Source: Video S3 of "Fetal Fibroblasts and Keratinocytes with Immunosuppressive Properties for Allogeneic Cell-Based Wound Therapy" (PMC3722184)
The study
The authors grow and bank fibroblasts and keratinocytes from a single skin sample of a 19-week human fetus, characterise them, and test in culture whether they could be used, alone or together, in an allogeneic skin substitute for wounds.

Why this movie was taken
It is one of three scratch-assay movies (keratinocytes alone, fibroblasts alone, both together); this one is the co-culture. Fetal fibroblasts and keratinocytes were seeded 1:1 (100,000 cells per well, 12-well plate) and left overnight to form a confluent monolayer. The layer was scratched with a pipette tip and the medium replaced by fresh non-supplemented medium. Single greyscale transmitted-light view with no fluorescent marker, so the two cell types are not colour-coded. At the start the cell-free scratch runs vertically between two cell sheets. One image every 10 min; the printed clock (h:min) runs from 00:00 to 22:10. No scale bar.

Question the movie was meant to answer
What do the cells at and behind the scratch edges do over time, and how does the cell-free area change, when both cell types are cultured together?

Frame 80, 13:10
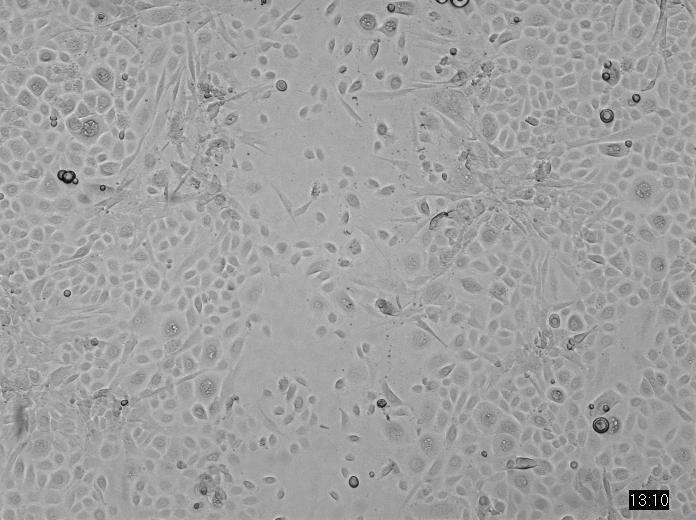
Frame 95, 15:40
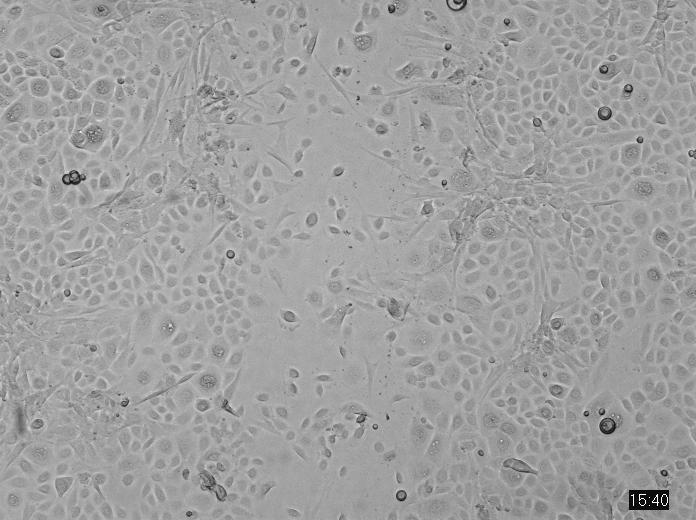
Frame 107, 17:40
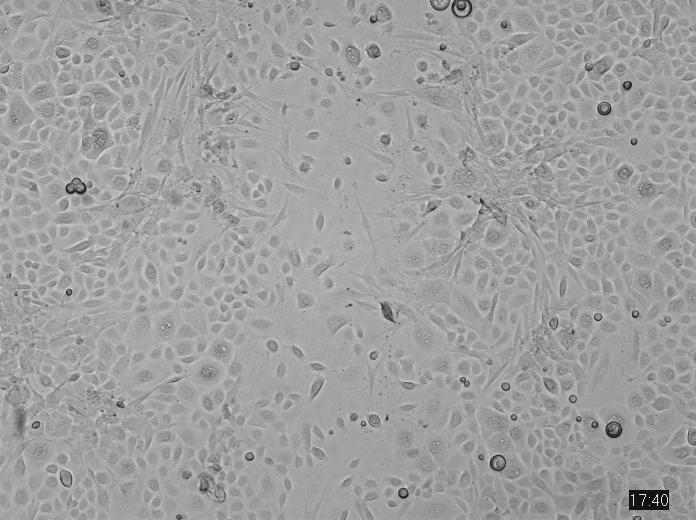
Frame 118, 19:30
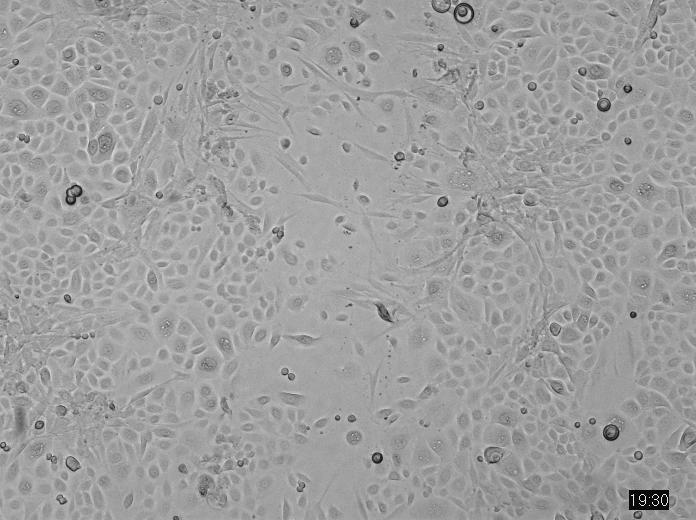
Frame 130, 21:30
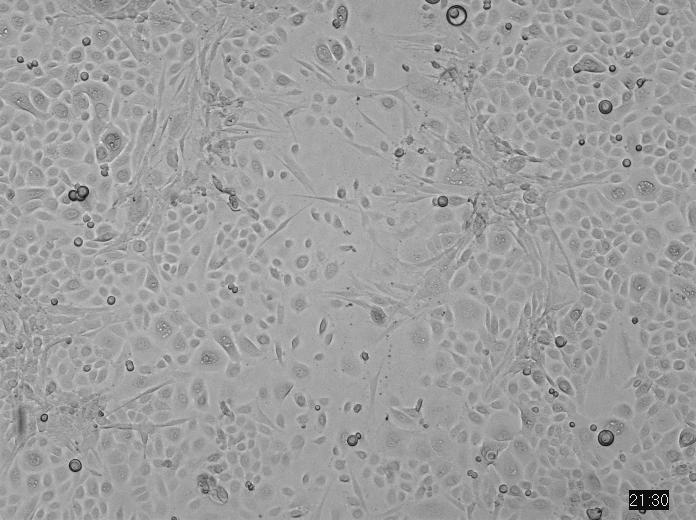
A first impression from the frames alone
Possible cell-in-cell event: a round body becomes enclosed within the outline of a large granular cell. Seen: the large coarse-textured cell sits among small cells until about 12:00. A pale oval or round body presses against it by 13:50 and stays there. From about 18:20 both lie inside one shared outline, and by 20:10-22:10 a teardrop-shaped cell appears to hold the round granular body inside it. The pair stays together for over 8 h while neighbours shuffle past. Established: epithelial cells can internalise neighbours (entosis or engulfment), and weak matrix adhesion favours this; phagocytosis of dying cells is also known. Inference: adhesion in this culture fluctuates, which could promote it. Overlap, fusion or a binucleate cell would look similar in transmitted light. My notes missed it.

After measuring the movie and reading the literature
Small skin cell nestled inside larger neighbour's outline
In one pair of cells in this fetal skin culture, a small cell pressed against a large grainy one, came to lie within its outline at about 12-13 hours and was still there, intact, when filming stopped 9 hours later; the film cannot show whether it was swallowed or merely tucked over or under its neighbour.

The tests that would decide whether one cell is inside another, z-sections and membrane or nuclear labels, cannot be run on this film. What remains is one pair in one movie: a small cell that comes to share a large cell's outline. It began earlier than reported, and the roles were partly reversed.

Stepping through every frame from 55 to 134, a large cell with a coarse granular body sits among small neighbours. At frames 65-69 a small dark cell lies against its upper edge behind a bright border. The border opens at 70-72. By about frame 73-81 (12:00-13:20) a small smooth body and the granular body lie in one outline, and they remain so to frame 134, about nine hours. The small cell is the possible guest, and the event starts some five to six hours before 18:20.

Brightness measurements agree in part. With hand-placed seeds the inner border falls from 7.9 to mostly -4 to -10 while the outer outline stays at 14-33. With automatic seeds the pair is 4th lowest of 121 lasting pairs in that sheet, the other six below zero being debris, fibroblasts or fibroblast-crossed tracks. However, its value is then only -1.9, its longest borderless run is 20 frames, joint 9th of 121, and 21 of 121 pairs have runs of two hours or more. I therefore do not claim that the contact is unique. Nor is staying together telling: 92 of 162 ordinary neighbour pairs did so. Drift is about 2 px.

The meaning is unsettled. For engulfment: a ring and crescent at frames 84-99, a change to unsupplemented medium, and starvation as a known trigger of entosis. Against it: the guest stays at the edge, shows no progressive decay and regains some border at the end. A shorter shared outline appears beside it, and in the keratinocyte-only film a small cell hugs a granular one and then separates. I favour a living cell tucked over, under or into a fold of a larger one (65%), then true cell-in-cell (25%), then fusion or a binucleate cell (7%). The cause is untested.

The paper's Fig 5 shows this very field at 20 h, but too small to resolve the pair and without comment; the text reports closure only. The nearest paper opened describes proven entosis in adherent tumour lines, with timings that fit and a mention of HaCaT keratinocytes. At best this would be one more, unproven, case in primary fetal keratinocytes.

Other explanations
1) True cell-in-cell (entosis-like, live guest), about 25%. For: a live neighbour enters within about 1-2 h; ring and crescent; medium changed to non-supplemented, and starvation is a reported trigger; published stages of about 1, 7, 3, 3 and >24 h allow a guest to be intact this long. Against: no clear vacuole all round, no clear crescent-shaped host nucleus, guest peripheral, no digestion within 9 h, inner border partly back at the end, no z information.
2) Fusion or a binucleate cell, about 7%. For: one outline, two nucleus-like bodies. Against: two separate cells beforehand (frames 65-69) and an internal outline afterwards.
3) Phagocytosis of a dying cell, about 3%. Against: guest not shrunken or fragmented; steady contrast.
4) Pure imaging artefact (focus, compression, drift), <1%. Neighbouring borders stay sharp; drift about 2 px.

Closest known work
Nearest opened: PMC5624876: staged entosis in adherent A431 and MCF7 by phase contrast, time-lapse and EM; rate 1.5-2%; guest exited in 4 of 13 cases; states that similar findings were described in HaCaT keratinocytes. Same: adherent monolayer, neighbour moving in, many hours of residence. Differs: tumour lines, internalisation proven.
PMC8534218 (opened): review citing Garanina 2015 on entosis in 'normal human keratinocyte culture' (HaCaT); guests can live 12 h or longer; HaCaT evidence is morphological. Garanina itself was not found in the open search.
PMC6695441 (opened): cell-in-cell in all 21 normal cell lines, including primary skin fibroblasts, and in healthy skin biopsies; mainly necrotic guests, 0.3% in the endothelial live-live control.
PMC5601622 (opened): starvation induces entosis.
PMC5505699 (abstract only): mitotic entosis in adherent epithelium.
Left as new: at most one unproven example in primary fetal keratinocytes.

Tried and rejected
Persistence of the pair as evidence of enclosure: rejected, 57% of ordinary pairs last as long. Uniqueness of the borderless contact: withdrawn, because with automatic seeds the test pair's longest run is only joint 9th of 121. Lasting cases elsewhere: none recognised among pairs with median <0 in both sheets and Video S1; the screen only covers pairs tracked from frame 77 and would miss guests lacking a separate seed. Nine ring-like cells in S1 gave no clear enclosure. First drift measurement failed, replaced by fixed specks. Fibroblast involvement or adhesion fluctuation as a cause: untested.

